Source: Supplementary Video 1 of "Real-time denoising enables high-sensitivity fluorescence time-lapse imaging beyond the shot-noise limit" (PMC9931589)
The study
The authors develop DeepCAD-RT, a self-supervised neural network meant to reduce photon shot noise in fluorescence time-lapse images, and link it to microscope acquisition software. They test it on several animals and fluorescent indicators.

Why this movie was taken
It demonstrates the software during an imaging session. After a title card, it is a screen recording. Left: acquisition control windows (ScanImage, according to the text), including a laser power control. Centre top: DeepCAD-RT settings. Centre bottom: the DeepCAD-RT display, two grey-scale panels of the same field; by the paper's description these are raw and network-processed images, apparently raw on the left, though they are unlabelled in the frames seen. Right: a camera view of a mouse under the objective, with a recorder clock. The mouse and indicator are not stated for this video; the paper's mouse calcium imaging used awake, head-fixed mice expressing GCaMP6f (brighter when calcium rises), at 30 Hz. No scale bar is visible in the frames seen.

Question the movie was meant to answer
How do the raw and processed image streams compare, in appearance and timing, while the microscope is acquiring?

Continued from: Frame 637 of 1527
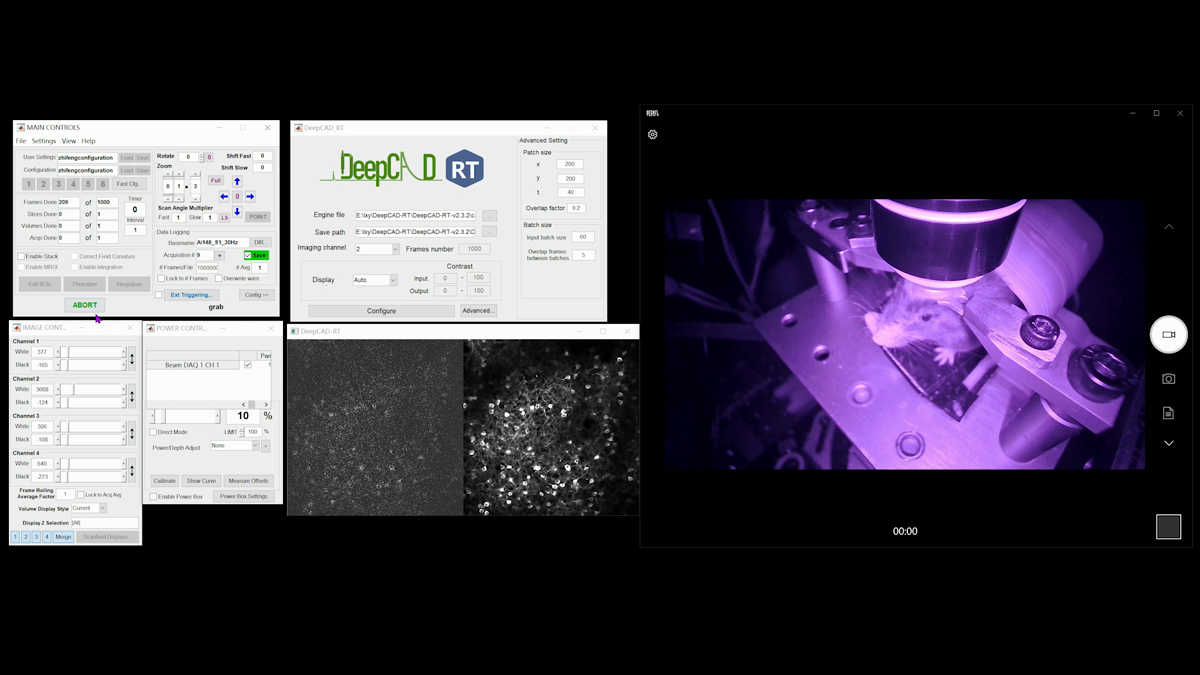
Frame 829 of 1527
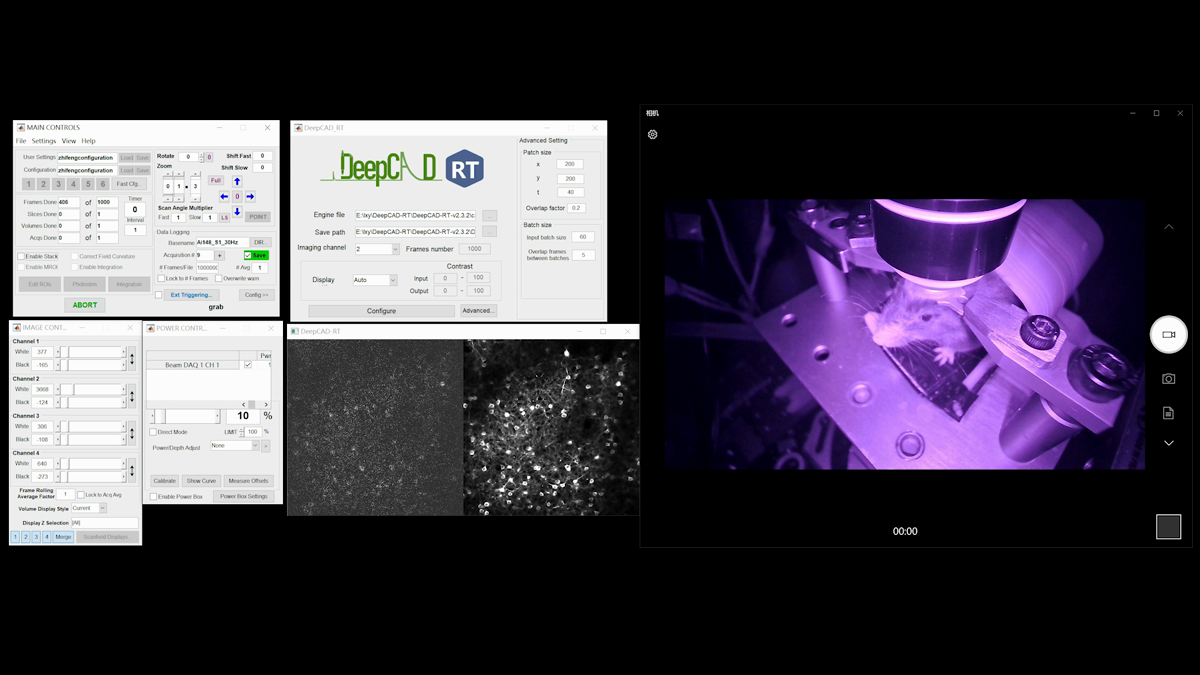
Individual neurons fire at different times while most of their neighbours stay steady, over about 6.5 seconds of scanning (roughly 209 to 406 acquired frames). In the processed panel, one soma left of centre flares together with several branching dendrites, then loses most of its brightness within about two seconds. A soma right of centre flares three times in about 3.5 seconds, with its dendrites lit in the strongest flare. Soma and dendrites brightening together fits a burst whose back-propagating spikes opened calcium channels along the dendrites. Clearance by pumps and exchangers would explain the fade.

A soma near the upper right flares for about a second, partly recovers, and flares again some two seconds later, so it probably fired two bursts. A soma at the upper margin has brightened again, and the same thin process below it lights up with it each time, which suggests its own dendrite.

The raw panel shows matching rises in all these somata, which supports real signals, but about a quarter of a second later than the processed panel. The two are therefore not paired frame by frame. The branching process at the upper edge fades and brightens again in the same shape, which strengthens the dendrite reading. The mouse makes no large movement.

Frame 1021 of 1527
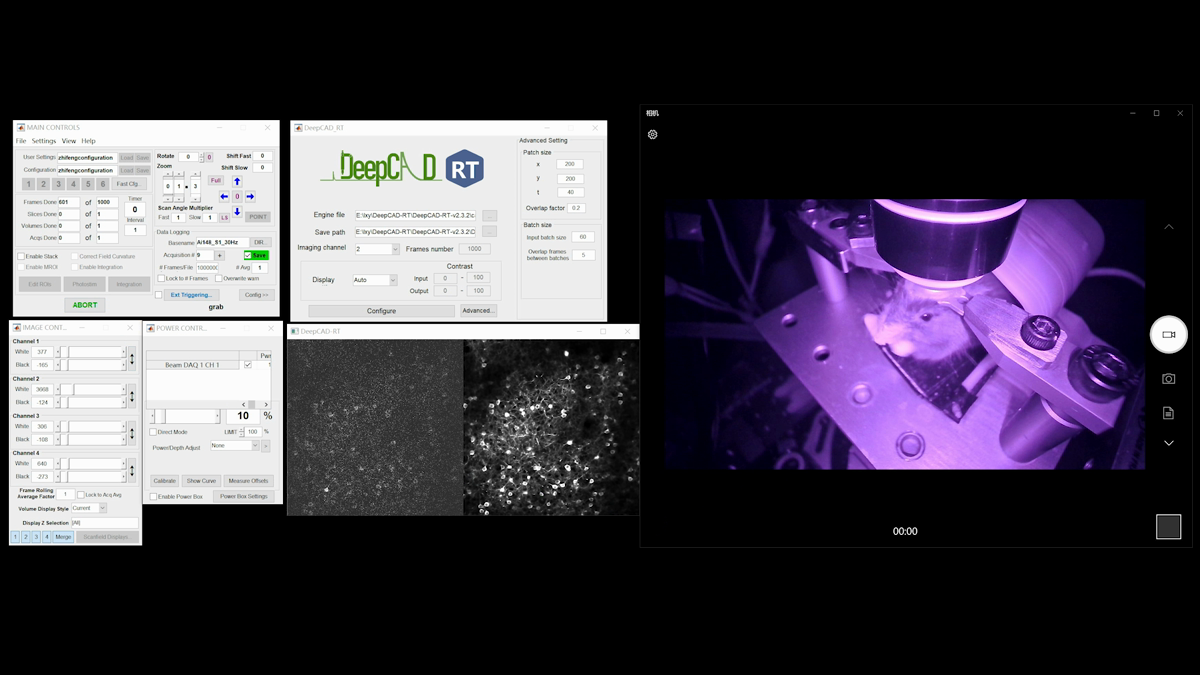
The mouse makes its first large movement: in the last two seconds or so of this 6.5-second interval, it lifts its forepaw from the support and holds it against its snout. Its eye narrows as the paw rises, then opens wider. This fits the start of face grooming, though it could be a reaction. The head holder and base shift slightly beneath a still objective in two steps, ending about half a second before the animal stirs, so the stage was probably moved and may have provoked it. Coordinated reaching strongly supports wakefulness, which the open eye alone could not prove.

The neurons continue firing at different times. The soma at the upper right flares several more times before fading, and the one right of centre flares again with its dendrites. One low in the field is now bright in both panels, again supporting a real calcium signal. The soma at the upper margin fades and later brightens again, probably from separate bursts.

With a lag of about five seconds, these signals probably precede the grooming. Paw and face contact could drive touch neurons if this is somatosensory cortex, but any such response, or any shift of the imaged field caused by the stage, should appear only later.

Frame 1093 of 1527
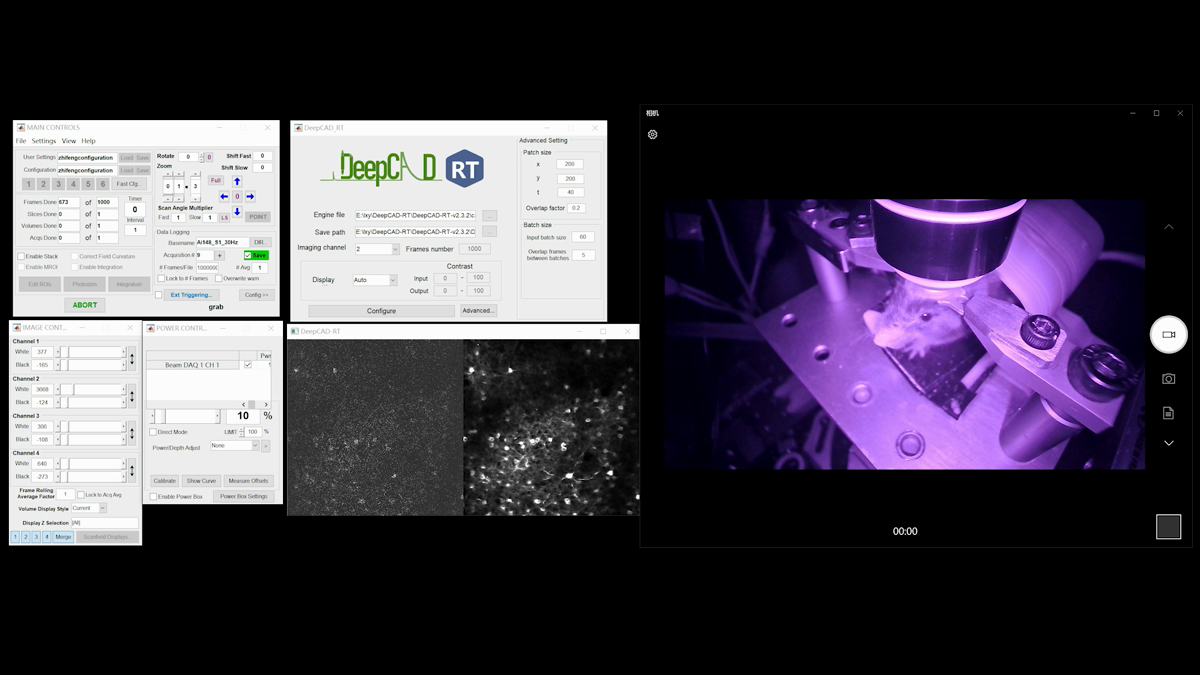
The cortex slides within the plane of focus in two equal steps, carrying all its cells together. Each step shifts every soma toward the lower edge by about a tenth of the field, roughly two soma diameters, and the pattern matches closely once the shift is removed. Neither calcium clearance nor a change of depth would do that. The upper field darkens because sparsely labelled tissue moves in. The head holder made two small steps about five seconds earlier, before the paw lift, so a stage move seen through the display delay explains this better than the mouse moving its brain.

The raw panel jumps abruptly. The processed panel begins to change about a third of a second sooner and briefly shows the same somata at old and new positions at once. These doubled cells are not extra neurons: the network uses neighbouring frames, and in other work denoisers of this kind distort structure when those frames differ (PMC10766531).

Over these 2.4 seconds (roughly 601 to 673 acquired frames), the mouse takes its forepaw from its snout, spreads its digits, and sweeps it beneath its jaw. This could be broken-off grooming or a search for support. The holder moves twice more meanwhile, so the animal may be reacting to it. The cortical activity accompanying these movements has not yet reached the screen.

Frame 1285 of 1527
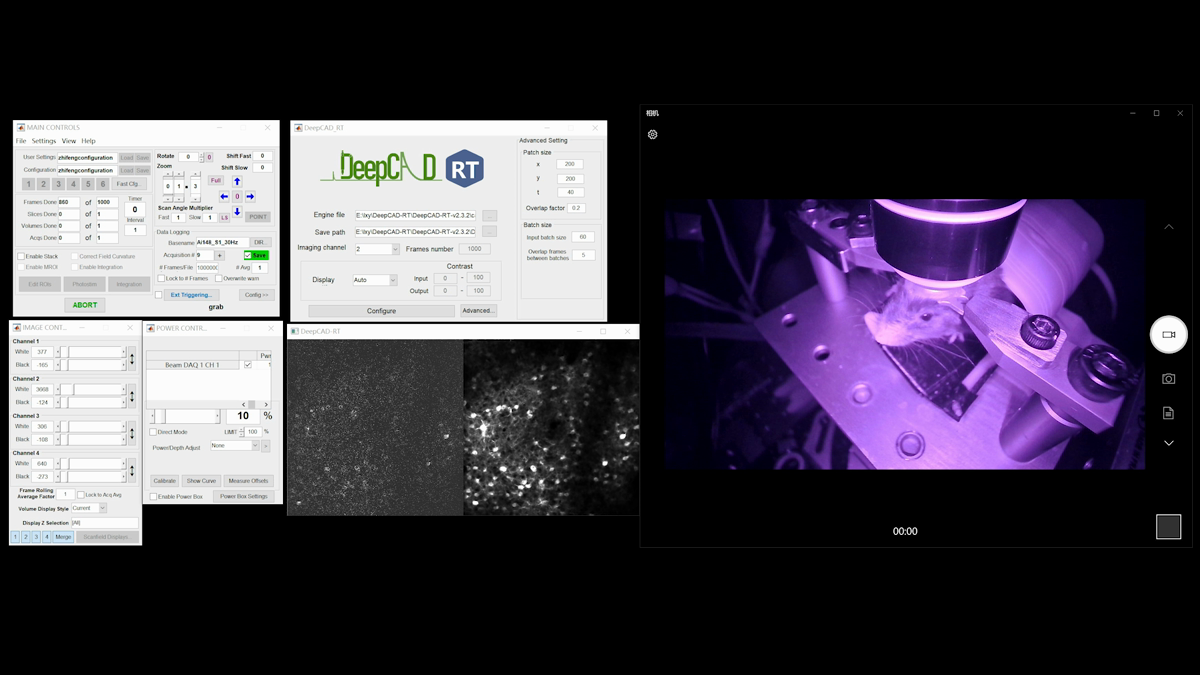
The cortex keeps firing while it is moved under the focus, over about 6.3 seconds (roughly 673 to 863 acquired frames). The neuron left of centre that flared with its dendrites earlier does so again, dims, and flares once more in the same branching pattern about three seconds later. This suggests separate bursts in one probable pyramidal cell, with calcium cleared between them. The neuron right of centre also flares with its dendrites early on.

Somata, neurites and a round dark gap then move together in two abrupt steps, first sideways and then toward the upper edge, each about a fifth of the field. The head holder made its own two moves about five seconds before them, and the second reversed the earlier pair just as the field does here. The objective stays still, so the stage under the mouse was moved, and the display lag has held near five seconds. During each step the processed panel repeats somata in short rows where the raw panel shows single cells, so these copies are not neurons.

A soma bright for over two seconds near the upper margin leaves the field with the second step, so its disappearance is not calcium clearance. A newly visible cell near the right edge shines in both panels. The dark gap and dark band are probably vessels, which lack indicator and whose blood absorbs light. The mouse stops sweeping its paw after about two seconds.

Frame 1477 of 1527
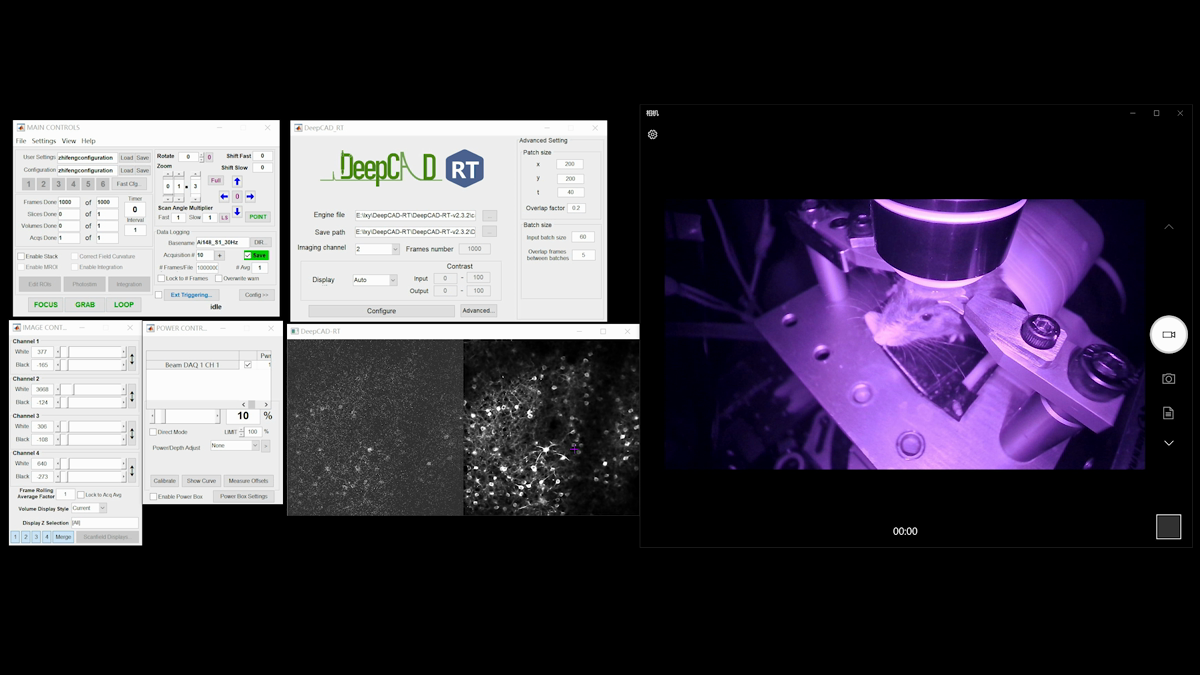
The cortex is now sampled at one steady site on the display, and its neurons keep firing at different times until the 1000-frame recording ends. The somata and the round dark gap hold their positions. Processed cell rims and neurites sharpen only about two seconds after the last field step, which fits a later batch free of motion better than a change in the cells.

The neuron left of centre flares again with the same dendrites early on, about three seconds after its last such flare, then dims over roughly three seconds, probably as calcium clears. A branching process below the upper row of somata then lights up. Near the end, a soma below the dark gap flares with several radiating dendrites, suggesting a burst that spread into its dendritic tree. The raw panel shows that soma clearly but hardly any of its dendrites.

This cell's brightness then stays fixed because both panels freeze, not because calcium stays high. They freeze within about a third of a second of the laser glow going out. The head holder moved once more about two seconds before the freeze, but the field never showed that step, as it should have if the lag had fallen below two seconds. So roughly the last five seconds of activity were probably never displayed. The mouse blinks and its whiskers swing as the glow goes out, perhaps a reaction to the shutter.

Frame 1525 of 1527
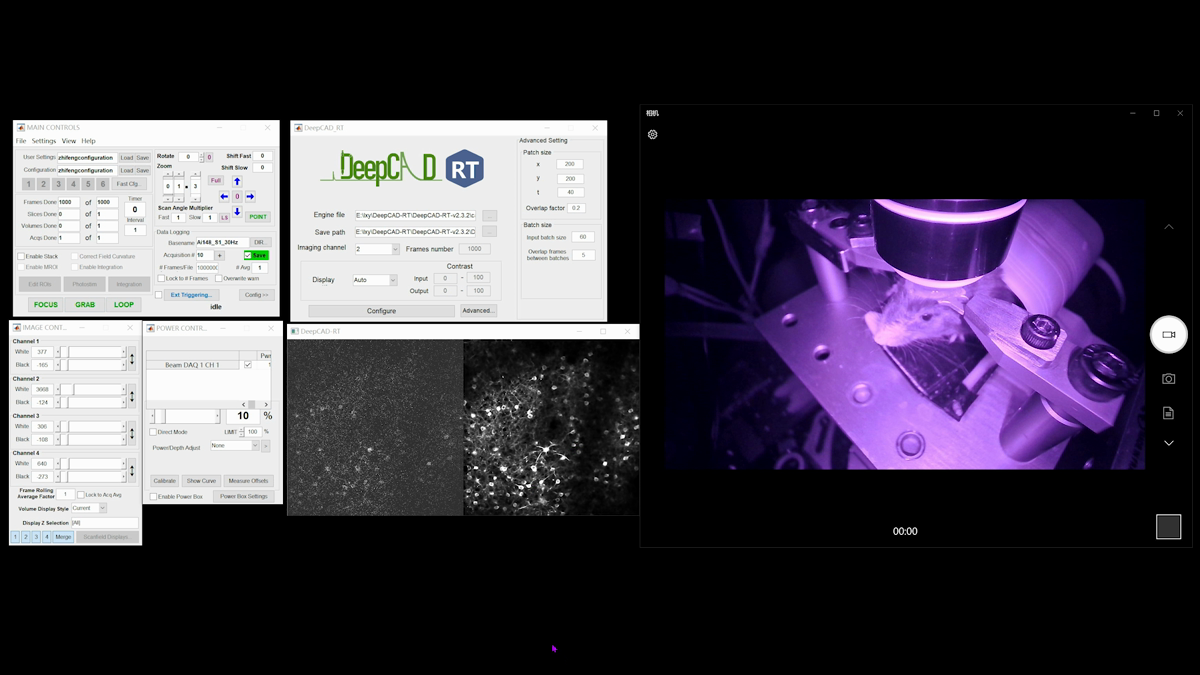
The neurons are no longer being sampled, so their present activity is unknown. The microscope stays idle at 1000 frames, and the soma below the dark gap and its dendrites remain equally bright for roughly 1.6 seconds. A brief GCaMP6f transient should have faded clearly by then, and neighbouring cells should have flickered, so the cells are seen in a held image rather than in sustained firing.

No later activity appears, so the display is not slowly emptying a queue. If the settings read as 60-frame batches with a five-frame overlap, an unfinished final batch alone would hide at most about two seconds. The steady five-second lag means that about 150 frames of cortical activity were probably left off the screen, although the microscope's own counter shows they were acquired.

The mouse keeps its eye open and its head and body still, with no further grooming. The whiskers below its jaw keep moving, so it is alert and may be whisking, but the recording is too slow to give a rate. Whatever these neurons now encode goes unrecorded.

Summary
These are probably cortical neurons of an awake mouse. The file name "Ai148" suggests they express GCaMP6f, which brightens when spikes let calcium into the cell and fades as calcium is cleared. Times below count from the start of scanning, about movie frame 420, assuming 30 Hz.

For about five seconds the cells appear frozen because the display holds earlier images. Somata then brighten and fade at different times while most neighbours stay steady. Several neurons flare repeatedly, some together with branching dendrites, and largely recover within two or three seconds, which fits bursts followed by calcium clearance.

The head holder moves in small steps beneath a still objective, first at about 16–17 seconds. The mouse lifts its forepaw to its snout at about 18–20 seconds and sweeps it beneath its jaw until about 24 seconds. The displayed field makes matching in-plane steps between about 21 and 28 seconds, each about five seconds after the holder, so the stage was probably moved. The cells themselves did not change. Scanning ends at about 33 seconds, and the last active cell then stays frozen on screen.

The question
The movie answers this partly. For appearance it is fairly clear: the processed panel shows somata, neuropil and dendrites where the raw panel shows mostly grains (frames 633, 1021, 1525). The most active somata have matching raw rises, so those signals were not invented. Fine dendrites often lack a visible raw counterpart, and their fidelity is unproven. During each field step the processed panel draws the same somata at two or more positions, which the raw panel does not. Auto contrast prevents brightness comparison.

For timing, both panels resume and freeze together, but they are not paired frame by frame: processed cells and field steps appear about a quarter of a second before their raw counterparts. The delay from cells to screen is about five seconds at the start and stays there, as the stage steps show. The display stops with the scan, so roughly the last five seconds were probably acquired but never shown.

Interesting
1. Somata and several dendrites brighten together, and one cell left of centre repeats this about three seconds apart. Bursts whose spikes back-propagate could open dendritic calcium channels, though in awake visual cortex strong dendritic input can also produce coupled signals (PMC6974354). I am moderately sure of bursts; the dendrites are clear mainly after processing. Patch recording from one neuron during faster, higher-signal imaging would test it.

2. A branching process at the upper edge brightens repeatedly in the same shape, with no soma identified. It could be a dendrite with local calcium events, or one driven by a soma outside the focal plane. I am unsure which. Imaging several depths nearly simultaneously, with sparse labelling to trace its soma, would separate these.

3. Once the five-second delay is removed, the neuron left of centre has at least three strong flares during the six seconds or so of paw movement, against two in the first 18 seconds. Movement or touch could drive it, but it is one cell picked afterwards, while the stage also moved. I have low confidence in a link. Synchronised paw and whisker video, a still stage and controlled face touch would test it.

